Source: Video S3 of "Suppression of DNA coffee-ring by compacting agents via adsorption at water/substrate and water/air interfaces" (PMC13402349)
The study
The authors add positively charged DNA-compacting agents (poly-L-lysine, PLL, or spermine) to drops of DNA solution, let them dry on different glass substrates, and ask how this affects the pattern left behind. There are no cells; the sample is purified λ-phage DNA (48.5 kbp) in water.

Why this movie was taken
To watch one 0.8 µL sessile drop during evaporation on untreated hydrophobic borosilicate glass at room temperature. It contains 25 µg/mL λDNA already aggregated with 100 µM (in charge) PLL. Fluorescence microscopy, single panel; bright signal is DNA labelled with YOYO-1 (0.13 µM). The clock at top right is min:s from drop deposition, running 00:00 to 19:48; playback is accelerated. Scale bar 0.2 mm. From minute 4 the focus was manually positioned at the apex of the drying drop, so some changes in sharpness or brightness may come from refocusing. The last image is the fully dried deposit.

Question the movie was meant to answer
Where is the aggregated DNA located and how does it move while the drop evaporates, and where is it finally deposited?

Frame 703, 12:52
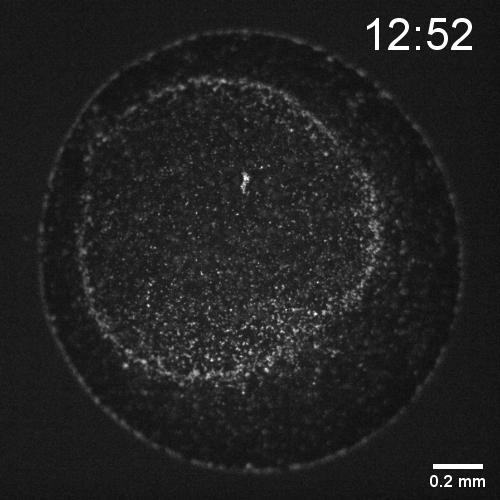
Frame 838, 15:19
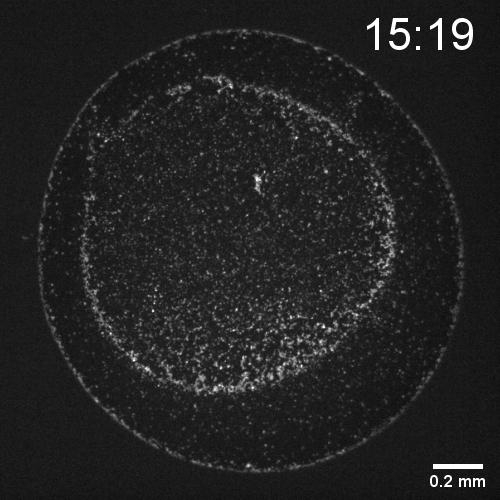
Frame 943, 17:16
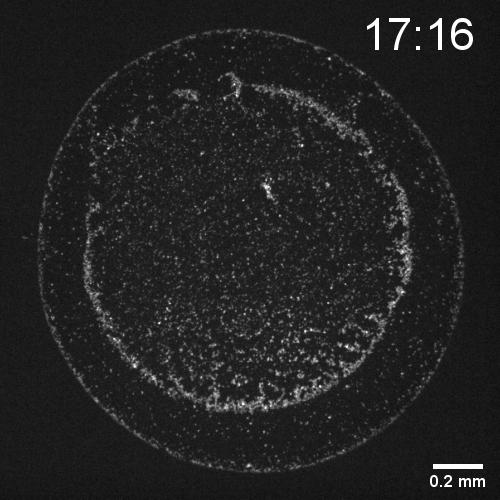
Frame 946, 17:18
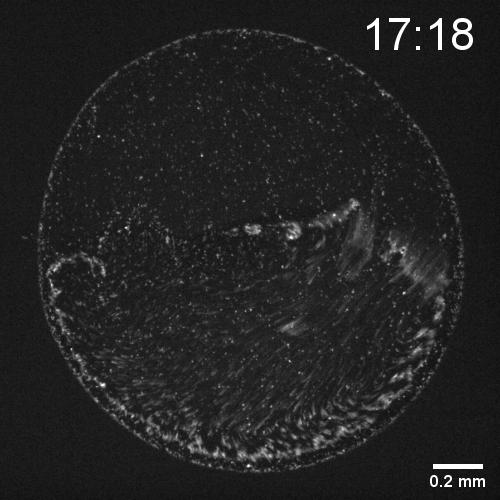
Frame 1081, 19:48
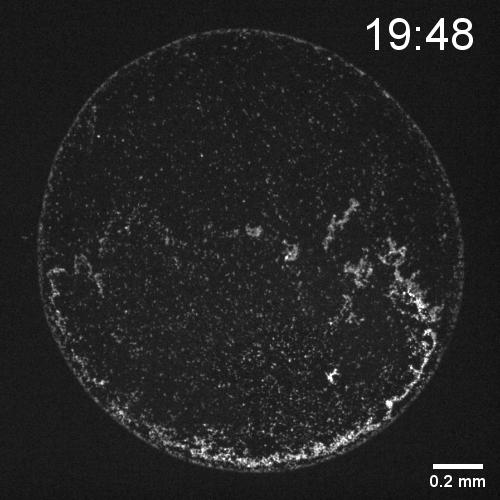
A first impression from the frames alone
Slow raft drift ends in a one-sided burst that sets the final DNA crescent. Seen: for minutes the raft drifts at a fraction of a micrometre per second. Between 17:16 and 17:18 one half of the footprint is stripped and the raft is thrown against the opposite edge, with streaked aggregates and curled torn flanks. The thin speck line at the old edge and the scattered specks in the emptied half stay. Known: drying drops can stick and slip. Inference: the final asymmetry is decided in about two seconds rather than by twenty minutes of transport, so the direction of failure may be the main variable in the pattern. Whether the contact line fails first, a hole opens in the thin liquid, or the raft ruptures and drives the flow is not shown.

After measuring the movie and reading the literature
Drying DNA drop snaps to one side
In one drying DNA drop, after 17 minutes with a fixed edge, the last liquid appears to have let go of about half of its footprint within about two seconds and dragged its floating layer of DNA clumps to the opposite edge.

What could not be tested comes first: there is no side view and no decoded frame between 17:16 and 17:18, so what failed first is not seen. Everything below is one event in one drop.

The event itself is real. A floating layer of DNA-PLL clumps drifted at about 0.4 µm/s for ten minutes, then moved about half a millimetre between two sampled frames, at 250 µm/s or more. It is the only such jump after minute eight, and the old drop edge shifted by no more than 0.6 pixels.

The best reading is that the contact line slipped on one side and the retreating liquid carried the layer (about 80%). A dark rim like a new liquid edge crosses the middle after the jump and recedes over the next minutes, and the still area behind it grows from 49 to 88% of the footprint. The emptied half becomes as still as the final deposit. Stillness alone is weak evidence: a third of the footprint was already still while wet. A hole in the film, or a raft that tore first, therefore remain possible. A rough budget suggests a liquid layer 12-26 µm deep and a contact angle of 3-7°, far below the 44° at which pure water recedes. The edge was probably held by adsorbed DNA and PLL, which is untested.

The claim that two seconds rather than slow transport set the asymmetry is not upheld. By the signal centroid, 44-55% of the final offset was there before, 31-47% came with the jump, and 9-14% later. These figures depend on threshold and on one focal plane. The crescent outline does appear with the jump.

Does the raft's prior lean choose the direction? In this drop the jump points 4-34° from it, depending on the measure. In Video S4, on hydrophilic glass, the small prior lean does not match the side that slips first. That slip also starts on one side but spreads all round and ends in a central deposit. So the lean is at most a lead.

The paper prints the state before the jump and the final deposit without describing the jump. The nearest known case opened is late depinning of pinned low-sugar drops at 0.9 of drying time, leaving the ring behind; trapping at the air-water surface is also known. What is left is a new instance, with a floating DNA layer as cargo. Its use is as a caution: in this drop, suppressing the ring did not give an even coating.

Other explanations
1. A dry hole opens in the thin liquid on that side and reaches the edge: about 10%. For: liquid thin (inferred). Against: no hole at 943; emptied zone reaches the old edge at 945. Needs frame 944 or side view; neither available.
2. Raft ruptures or contracts first and drives the flow, possibly leaving clear liquid behind: about 7%. For: upper-left rim already fragmented; curled, torn flanks at 945; stillness alone would also fit clear liquid. Against: the new dark rim recedes as a liquid edge would and the top annulus brightens.
3. Knock, tilt or draught: about 3%. For: single event. Against: registration within 0.6 px; drops shielded from airflow by Methods; bias predates the burst; hydrophobic stills differ in direction. A local glass flaw is not excluded.
4. Refocus or splice artefact: under 1%. Clock and old edge continuous, motion streaks at 945.

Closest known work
Nearest opened: PMC6289994 (passages). Low-sugar pinned drops: outward flow rises near 0.9 of drying time, then the line depins at a flow maximum of about 40 µm/s and the edge ring stays. Same: late depinning that leaves the edge deposit. Differs: suspended particles, no raft, no one-sided throw in the passages read. Left as new: a floating DNA-PLL layer carried to the far edge in one step, seen in one drop.
PMC13402349 (source, opened): same movie; before and after shown, slip not described.
PMC4835725 (passages): particles caught at the air-water surface form a viscous layer; no late slip in passages read.
PMC5658432 (passages): microparticles moved by a depinning line on PDMS, by capillary force.
PMC11809338 (passages): polymer drop at atmospheric pressure depins at 16.3°; stick-slip under vacuum.
PMC4667246, PMC10269432, PMC4532859: abstract openings only, general stick-slip.
The search covers openly licensed titles and abstracts only.

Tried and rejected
- Alignment of about 11° between prior offset and throw: withdrawn, because the later offset contained the earlier one. The burst step alone gives 4-29°, other measures 18-34°.
- Raft bias as a general predictor: S4 does not agree; its offsets are small and focus is on the substrate, so a weak test.
- Stillness as proof of dryness: fails alone, since 32% of the footprint was already still while wet.
- Background level as wet/dry marker: upper patch +0.8 against +0.7 outside, no clear signal; only the top annulus and new rim show it.
- Gap between raft and edge by angle: rim search unreliable.
- One-sided onset special to hydrophobic glass: rejected by S4.
- Whole-image correlation for static specks: ambiguous; replaced by spot matching.

